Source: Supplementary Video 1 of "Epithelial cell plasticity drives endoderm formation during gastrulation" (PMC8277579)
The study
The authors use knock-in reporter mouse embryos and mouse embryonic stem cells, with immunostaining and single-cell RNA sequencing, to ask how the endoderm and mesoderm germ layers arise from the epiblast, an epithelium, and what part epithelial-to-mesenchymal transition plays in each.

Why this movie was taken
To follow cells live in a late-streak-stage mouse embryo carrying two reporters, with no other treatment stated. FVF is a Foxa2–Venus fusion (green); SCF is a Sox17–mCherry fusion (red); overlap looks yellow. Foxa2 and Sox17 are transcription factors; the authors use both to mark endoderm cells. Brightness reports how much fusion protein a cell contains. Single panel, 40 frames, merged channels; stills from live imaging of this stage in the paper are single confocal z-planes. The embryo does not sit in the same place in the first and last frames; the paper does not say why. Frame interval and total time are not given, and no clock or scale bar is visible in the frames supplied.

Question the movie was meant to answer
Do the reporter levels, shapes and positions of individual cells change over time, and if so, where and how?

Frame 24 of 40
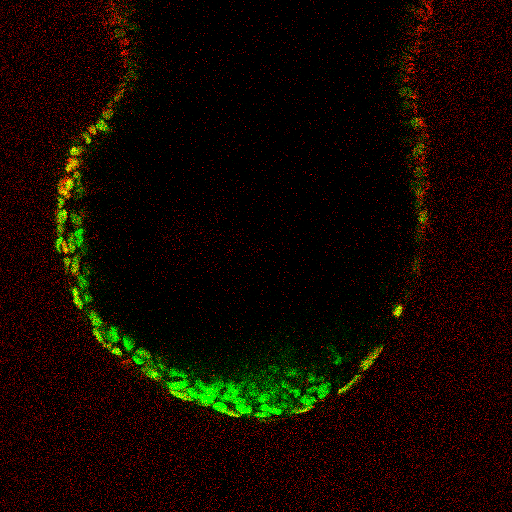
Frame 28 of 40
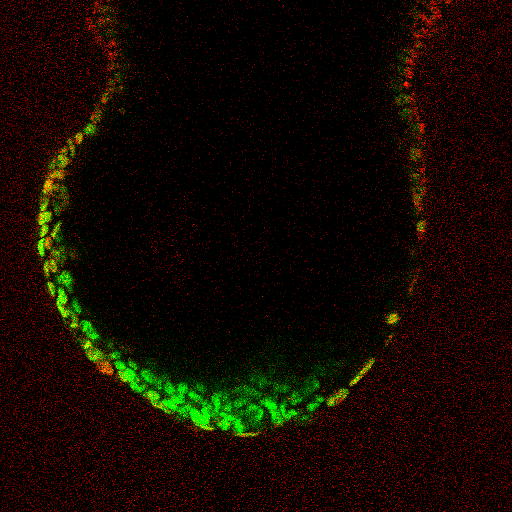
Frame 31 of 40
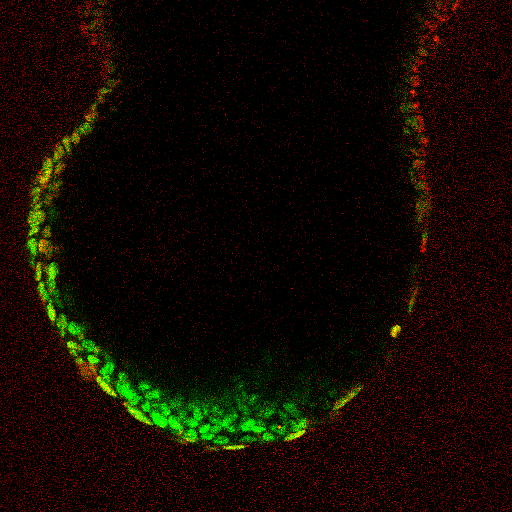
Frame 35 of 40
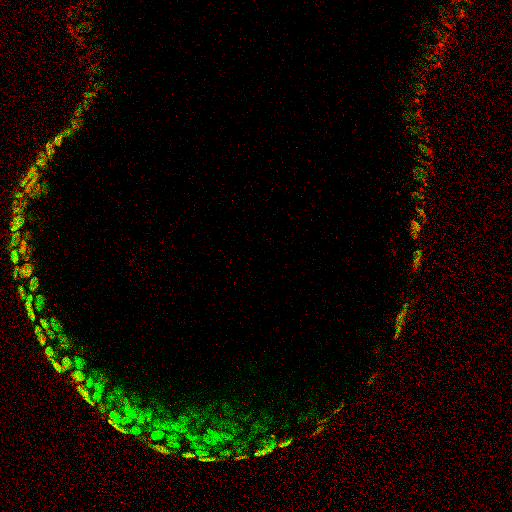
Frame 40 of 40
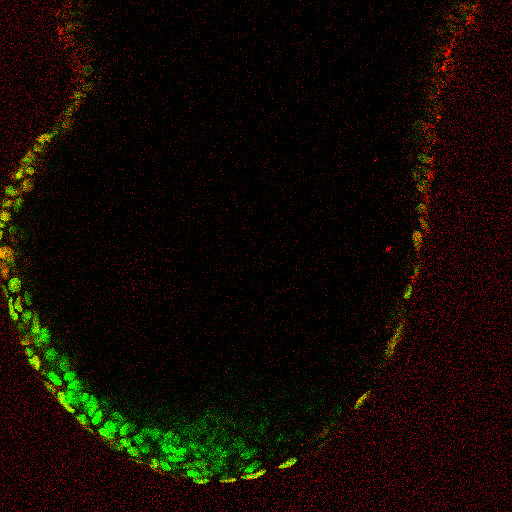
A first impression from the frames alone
Two stacked double-positive cells resolve into two neighbours in the outer row: a candidate insertion event. In frames 31-33 a flat double-positive outer cell seems to have a second Foxa2- and Sox17-carrying nucleus against its inner, posterior side. By frames 34-35 the two lie end to end in the surface row, and they move further apart through frame 38. The notes report no traceable entry into the sheet, and this is the nearest the frames come to one. Inference: an inner cell already carrying Sox17 may have wedged into the endoderm, so Sox17 would rise before or during insertion. Division of one flat cell, or two overlapping flat cells sliding apart, would look similar in one plane.

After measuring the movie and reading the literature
Surface cell pair separates; insertion is not shown
In one embryo, a cell carrying both endoderm markers appears at the edge of a flat surface cell and ends up as its spaced neighbour in the outer row, but a single optical plane cannot show whether it pushed in from inside or was already in the sheet and slid into view.

The deciding tests (neighbouring planes, a membrane label, a lineage label) cannot be run on this movie, so how the pair arose is untested. What follows concerns one pair in one embryo.

During mouse gastrulation new endoderm cells travel beneath the surface layer and push into it. The first reader thought one entry might be visible behind the distal tip in frames 31-38.

Something real is seen. A flat Foxa2/Sox17 double-positive surface cell (A) acquires a double-positive neighbour (B) at its posterior edge. They touch in frames 33-34 and are separated from frame 35; centre distance stays near 20 px in frames 31-34 and reaches 32 px by frame 38.

The 'stack' was largely misread. The nucleus directly inside A in frames 31-32 is a third cell, X, with little Sox17 (segmented R/G 0.07 in frame 31), and a green nucleus stays under A after B separates. B is clear only from frame 33. Before that there is red at X's posterior tip in frame 31 (73±11, null maximum 61) and a marginal object in frame 32 (57±12, null maximum 52.5).

For insertion: B's estimated position moves outward from 7.5 to 2.6 px between frames 31 and 32, a faint red haze outside it vanishes by frame 33, and red at its site rises gently. But the step rests on the frame where B's identity is weakest, and a second depth estimate is erratic.

For a cell sliding into plane: A appeared at the same spot between frames 28 and 29, from low to bright in both channels. Similar appearances occur elsewhere: 37 births in 257 peak-frames by a loose count, 10-14 in 149-250 by a strict one. B's profile also grows from 50 to 143 px. Against it: the strict count catches A but never B, and there is no global focus jump. I therefore hold out-of-plane entry at about 50% and insertion at about 30%. Division is unlikely, as A never rounds.

The source paper states for this video that Foxa2-high progenitors upregulate Sox17 and intercalate, and marks other cells in Extended Data Fig. 1a; Figs. 1 and 7 show only fixed tissue and a model. Intercalation needing Sox17 is also described elsewhere.

Conclusion: the pair and its separation are confirmed; the initial stack is mainly a different, Sox17-low cell; insertion is undecided, and even if true would illustrate a process the paper already reports.

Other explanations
1. True insertion of an inner cell, about 30%. For: red at the posterior tip of the inner nucleus in frame 31, outward step of about 5 px to frame 32, gap widening later, gentle rather than abrupt rise of red, and a faint red haze outside B in frames 31-32 (73-75, against 24-27 outside) gone by frame 33 (29), which could be a displaced overlying cell. The haze site was chosen by eye. Against: the step rests on one ambiguous frame; the strip depth is erratic; no apical surface seen.

2. B is the old double-positive outer cell seen just posterior to A in frames 27-30, about 12%. For: it lay in the row 32 px from A in frame 30. Against: red at its extrapolated positions in frames 31-32 is background (22±8, 25±8), and it would have to jump about 14 px toward A.

3. X turns Sox17-positive and becomes B, about 5%. Against: a green, red-poor nucleus stays under A after B has separated.

4. Division of A or of B's parent, about 3%. Against: A keeps a flat profile in frames 29-40 with no rounded or metaphase-like figure. A chromatin label was not available.

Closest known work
Nearest, opened: PMC8277579 (source): same reporters, same movie, claims Sox17 upregulation with intercalation; it marks other cells at earlier times. What is left as new is only one undecided pair, with frame-by-frame numbers.

PMC3295824 (opened, passages): multifocal intercalation of definitive endoderm into visceral endoderm, failing in Sox17 mutants; uses lineage reporters and mutants, not a tracked Sox17-reporter cell.

PMC5450328 (opened, passages): Hex-tdTomato-positive definitive endoderm cells travel along the mesoderm wings before intercalating; different marker.

Not openable, so not tested: PMC4250291, PMC4216469, PMC2677989; known here only through citations in checks.

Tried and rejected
Contour kymographs (unreliable fits, replaced by strips). Watershed (merges A and X in several frames). Frame-31 inner nucleus X becoming B: disfavoured, a green nucleus persists under A. Continuity with the frame 27-30 outer cell: not supported (background red), not excluded. Global focus jump: not supported. Abrupt out-of-plane entry of B itself: not supported by the stricter birth count, which finds A but not B; my earlier argument from a single-frame R/G jump is withdrawn as too weak. Frame interval: stills compared with early frames; about 10 min is possible but not established, so no rates given. Searches 13-15, 18-20 and 23 listed no open paper tracking a Sox17-reporter cell through insertion; that is a limit of the search, not proof of absence.

